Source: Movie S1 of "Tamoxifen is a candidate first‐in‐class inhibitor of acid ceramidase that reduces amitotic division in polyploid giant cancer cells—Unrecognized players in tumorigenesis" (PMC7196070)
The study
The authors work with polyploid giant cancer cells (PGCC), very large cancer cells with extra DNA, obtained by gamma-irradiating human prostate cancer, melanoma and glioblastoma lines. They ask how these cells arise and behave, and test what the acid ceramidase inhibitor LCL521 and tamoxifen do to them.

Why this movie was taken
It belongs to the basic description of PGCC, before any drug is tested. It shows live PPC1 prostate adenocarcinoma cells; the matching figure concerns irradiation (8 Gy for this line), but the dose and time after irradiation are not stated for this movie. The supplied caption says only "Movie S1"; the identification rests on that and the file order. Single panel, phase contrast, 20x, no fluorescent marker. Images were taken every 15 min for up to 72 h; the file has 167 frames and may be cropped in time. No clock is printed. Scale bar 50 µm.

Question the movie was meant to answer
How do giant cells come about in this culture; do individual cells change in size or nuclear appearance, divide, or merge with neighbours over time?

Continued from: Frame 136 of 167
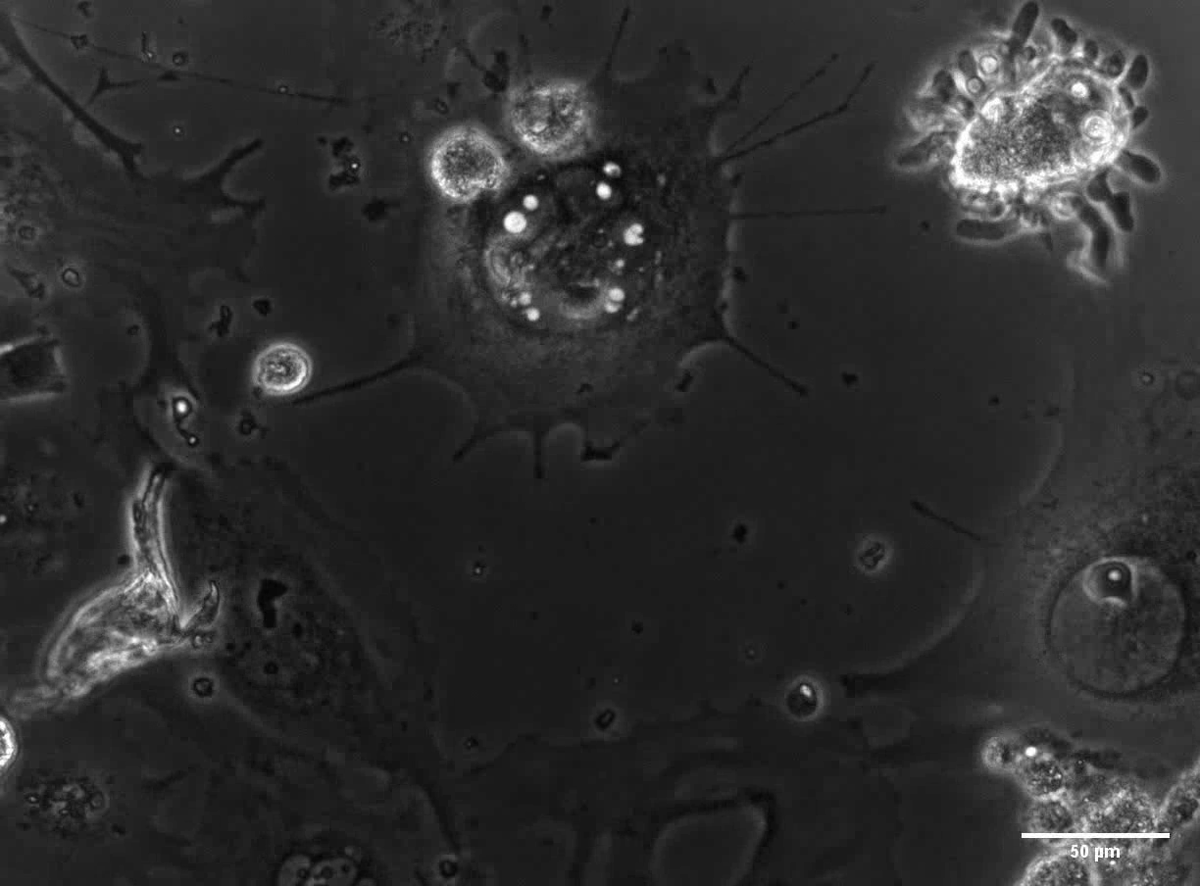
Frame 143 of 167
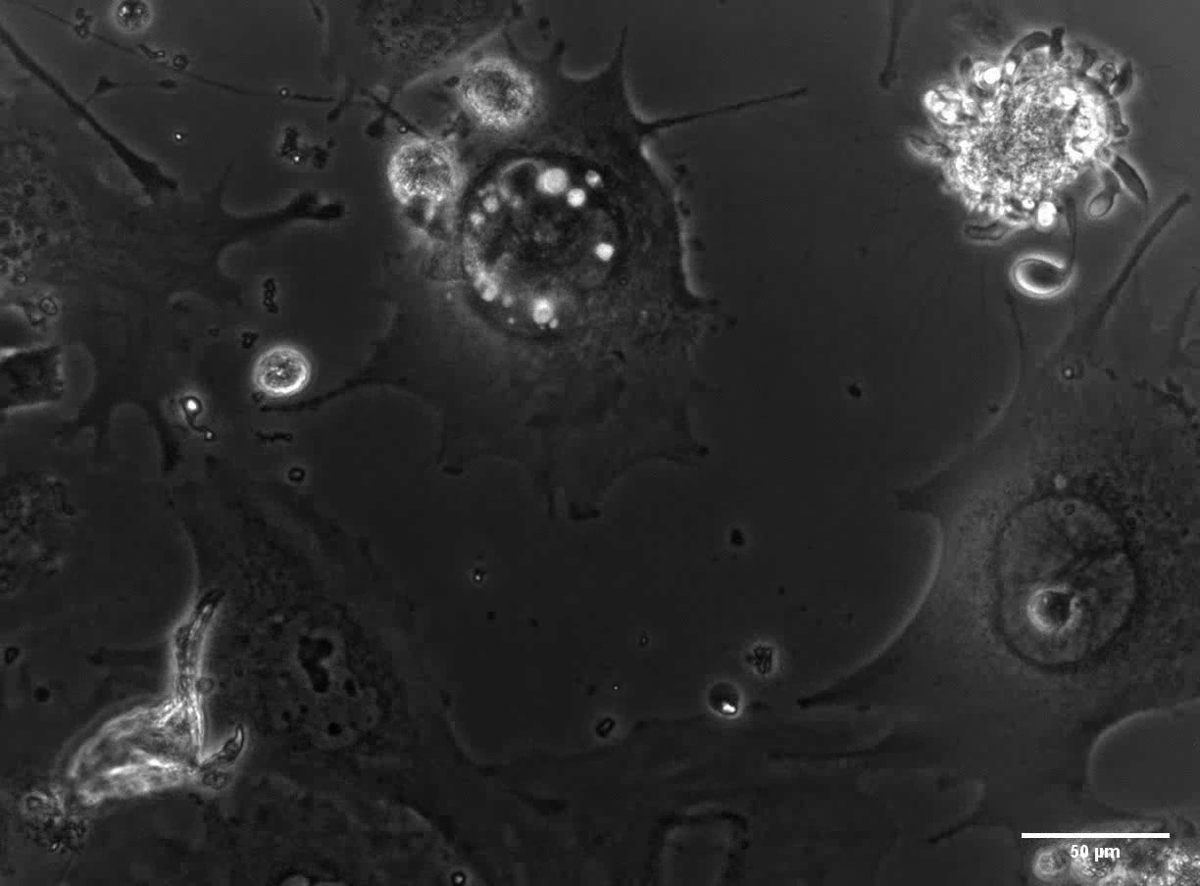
The two-sphere giant keeps degenerating, which strengthens death over arrested mitosis. Its oval core becomes a rounder, granular mass with a less distinct rim and many refractile blebs. One protrusion lengthens during the first 45 min, then curls into a loop on a thin stalk, perhaps as its cytoskeleton fails. It neither cleaves nor respreads.

The right-hand giant advances without dividing, its nucleus moving about 25 µm. The ringed body swings from the nucleus's top, around its right side, to below centre, yet stays inside the outline. That suggests something lodged in a nuclear fold as the nucleus rotates, although a vacuole sliding over it is possible.

The irregular giant withdraws most right-hand fibres and spreads downward; its two companions remain separate spheres.

The flat cell beside the fibrous material, the first division's broader daughter, pulls in its upper rear, mostly in the first 45 min, and the material shifts about 40 µm alongside, presumably dragged by traction. Its one large nucleus still holds a lobed nucleolus and smaller bodies. No fusion is visible.

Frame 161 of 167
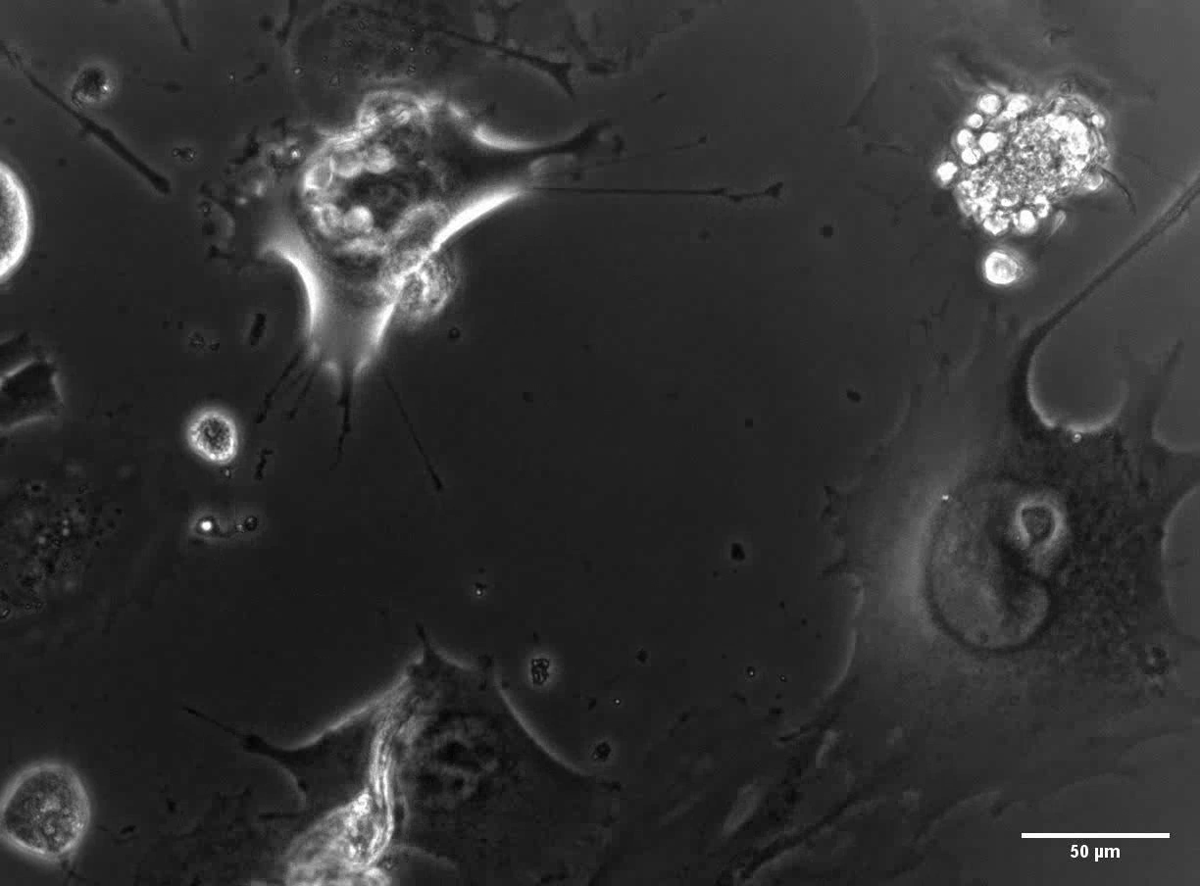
The irregular giant stops spreading and contracts without dividing. Over 4½ h, mostly the second half, its sheet narrows into a thick, refractile body with arms under tension and fine retraction fibres, as expected when actomyosin pull outlasts adhesion. Its many droplets give way to fewer, larger ones before the thickening body obscures them; coalescing lipid droplets or vacuoles would fit. One companion appears to cross its nuclear region and emerge at the lower right margin, which argues against fusion, though their identities become uncertain.

The right-hand giant crawls forward, its nucleus advancing about 25 µm while its rear stretches into a tail. The ringed body changes from ring to slit and back, ending in the notch of a kidney-shaped nucleus. That favours a body lodged in a deforming nuclear fold over one merely lying on top.

The two-sphere giant's fingers collapse into round blebs, and its loop becomes a sphere, consistent with cytoskeletal failure during death. Two rounded cells appear at the left edge, first rough, then smooth; death with swelling is likelier than mitosis, and neither divides in view.

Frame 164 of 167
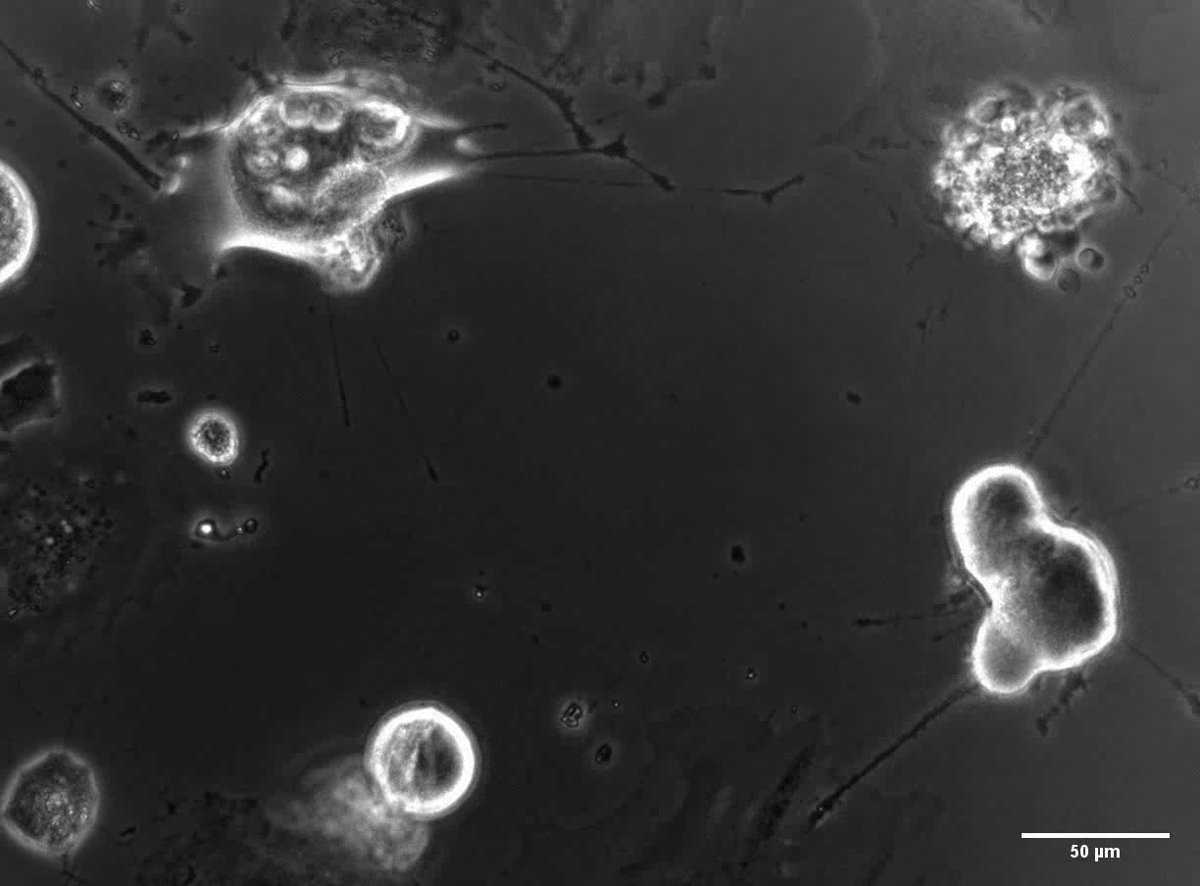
The right-hand giant rounds up and is the strongest candidate yet for giant-cell mitosis. Within 15 min its edge draws into concave arcs and its nuclear outline blurs; over the next 30 min its sheet collapses into a smooth, three-lobed, refractile body nearly 80 µm long, trailing retraction fibres. Loss of adhesions and a contracting actomyosin cortex would do this. Nuclear envelope breakdown is possible, but thickening also hides the nucleus. The lobes form without a spherical stage, so uneven rounding or large blebs are likelier than multipolar cleavage.

The flat cell beside the fibrous material probably enters mitosis: within 15 min it becomes a sphere about 36 µm across and stays round, with a dark central band resembling a metaphase plate. It is the broader daughter of the first division, which stayed in view beside that material, so a daughter born here has kept growing and rounds again about 29¾ h after its mother cleaved.

The irregular giant withdraws its lower arm without dividing. The two-sphere giant's outer blebs enlarge and lose refractility, suggesting its membrane is starting to leak.

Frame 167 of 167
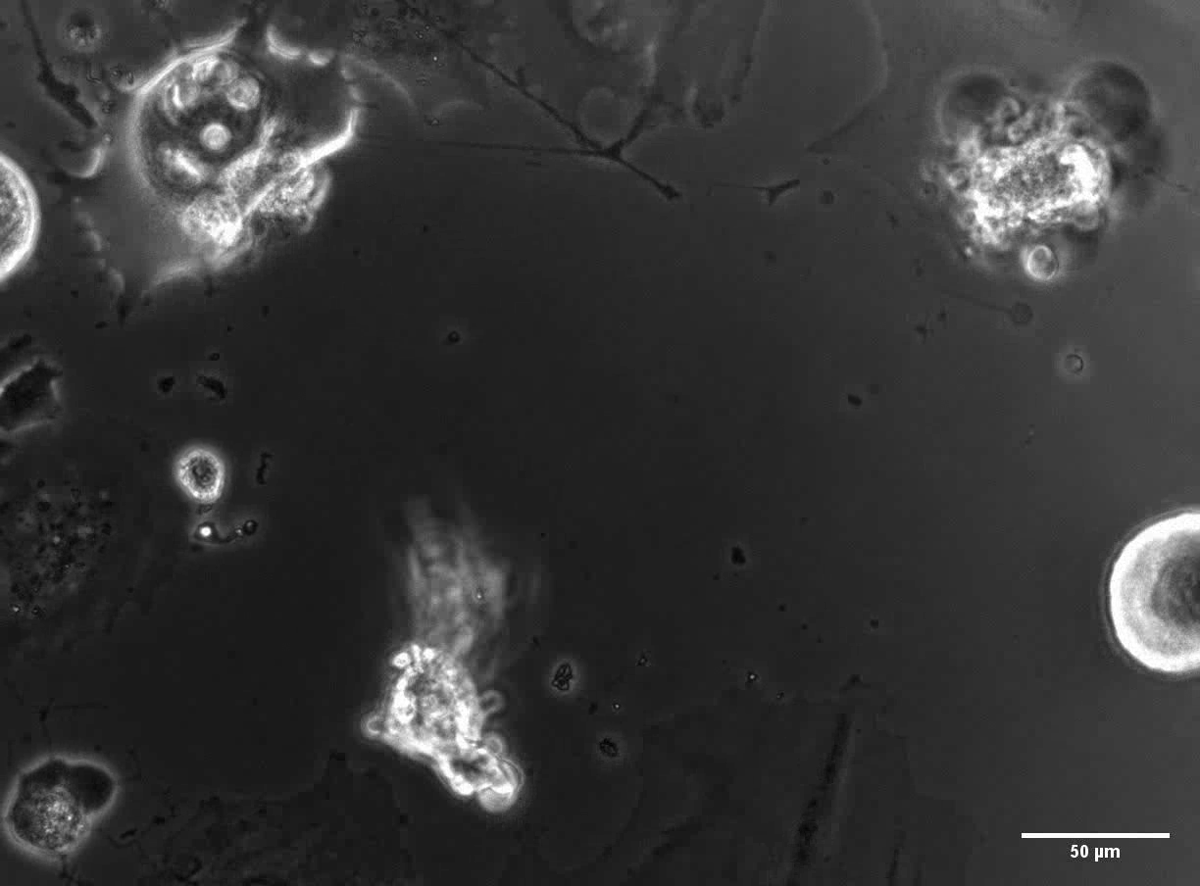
The right-hand giant completes its rounding: within 15 min its three lobes merge into one smooth sphere about 52 µm across, ruling out multipolar cleavage at that stage. If both are spherical, it has roughly three to four times the volume of the smaller mitotic cells. Cortical tension and loss of adhesion would explain this, and giant-cell mitosis remains plausible, but the sphere drifts partly out of view without cleaving, so detachment is also possible.

The cell beside the fibrous material keeps its dark band for 30 min, then becomes a blebbed, granular body with a narrower extension. Mitotic exit with unequal cleavage or death during mitosis could produce this; the movie ends too soon to tell.

The two-sphere giant inflates large, pale blebs, supporting death with a failing membrane. The irregular giant spreads leftward again, its nucleus moving about 35 µm, so its contraction was reversible.

Overall, the smaller cells probably divide, at sizes that may already be polyploid. None of the largest giants is seen to form or divide, and one pair of cells may have fused, so the giants' origin stays unresolved.

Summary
The culture combines dividing PPC1 cells, larger migratory giants and dying cells. Irradiation damage, which this file does not confirm, could uncouple genome growth from division. The giants are already large at 0 h and crawl by spreading broad lamellae while actomyosin probably pulls their rears into arcs and tails.

Smaller cells round into spheres about 33 µm across and probably divide at about 10.5, 16.75 and 19 h. Two daughters of the first are visible by 12.25 h; the other two divisions are partly hidden by the field edge. The first division's broader daughter stays in view, rounds near 40.25 h and shows a plate-like band, but its outcome is unresolved. These dividers need not be diploid: later work on irradiated PPC1 cells enriched polyploid giants with a 20 µm filter (PMC8125704), and the spheres here exceed that.

The two-sphere giant leaves early but stays joined to its long tail, returns from about 18 h, rounds up at 31–32 h and then blebs and degenerates. A second giant becomes a 52 µm sphere by 41.5 h without cleaving. The irregular giant contracts and respreads, so contraction alone does not signal death.

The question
The movie answers this partly: it shows how giants behave, but does not establish how they arise. No cell is followed from small to giant, so endoreplication, mitotic slippage and failed cytokinesis remain untested. Probable divisions of smaller, possibly polyploid cells appear around frames 39–50, 65–68 and 74–79; frames 46–50 best support two daughters. Nuclear shape and contents change, but phase contrast cannot measure DNA. None of the largest giants clearly divides: one degenerates (frames 124–167) and another rounds without cleaving (161–167).

Merging is possible but not established. In frames 98–114 a spindle-shaped cell crawls against the third division's inner daughter, their boundary disappears, and two nuclei sit side by side and move together for about an hour. Both cells' tails end on one stalk and let go in the same 15 min. Overlap of thin sheets could still explain this, and a dying cluster then hides the outcome. The newcomer's earlier history lies outside the field, so it could even be the sister daughter. Cells entering and leaving the field limit lineage tracing.

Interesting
1. The first division's broader daughter starts with several ring-like bodies in its nuclear region (frame 50). They disappear by about 6 h after cleavage, leaving one nucleus, about 27 by 40 µm later on, with a lobed nucleolus; the cell rounds again about 29¾ h after its mother cleaved. The rings could be small nuclei that rejoined or vacuoles that cleared. Confidence is high for their loss and for the lineage, low for their identity. H2B-FP with a lamin marker would test this.

2. A ringed body with a dense core moves around the right-hand giant's nucleus and ends in a notch of the deformed nucleus (frames 136–161). It could be an engulfed cell fragment or a vacuole. Confidence is moderate that it is held against the nucleus, low about its identity. Confocal imaging with membrane, lamin and LAMP1 labels, plus differently labelled cells mixed together, would test engulfment, and the same mixture would test the possible fusion.

3. The two-sphere giant probably keeps a tail over 100 µm long, whose swelling shifts both ways before the foot releases (frames 68–128). Tails may store or return cytoplasm and membrane. Confidence is high for attachment, low for function. Photoactivated cytosolic and membrane markers, with laser cutting, would test flow and tension.

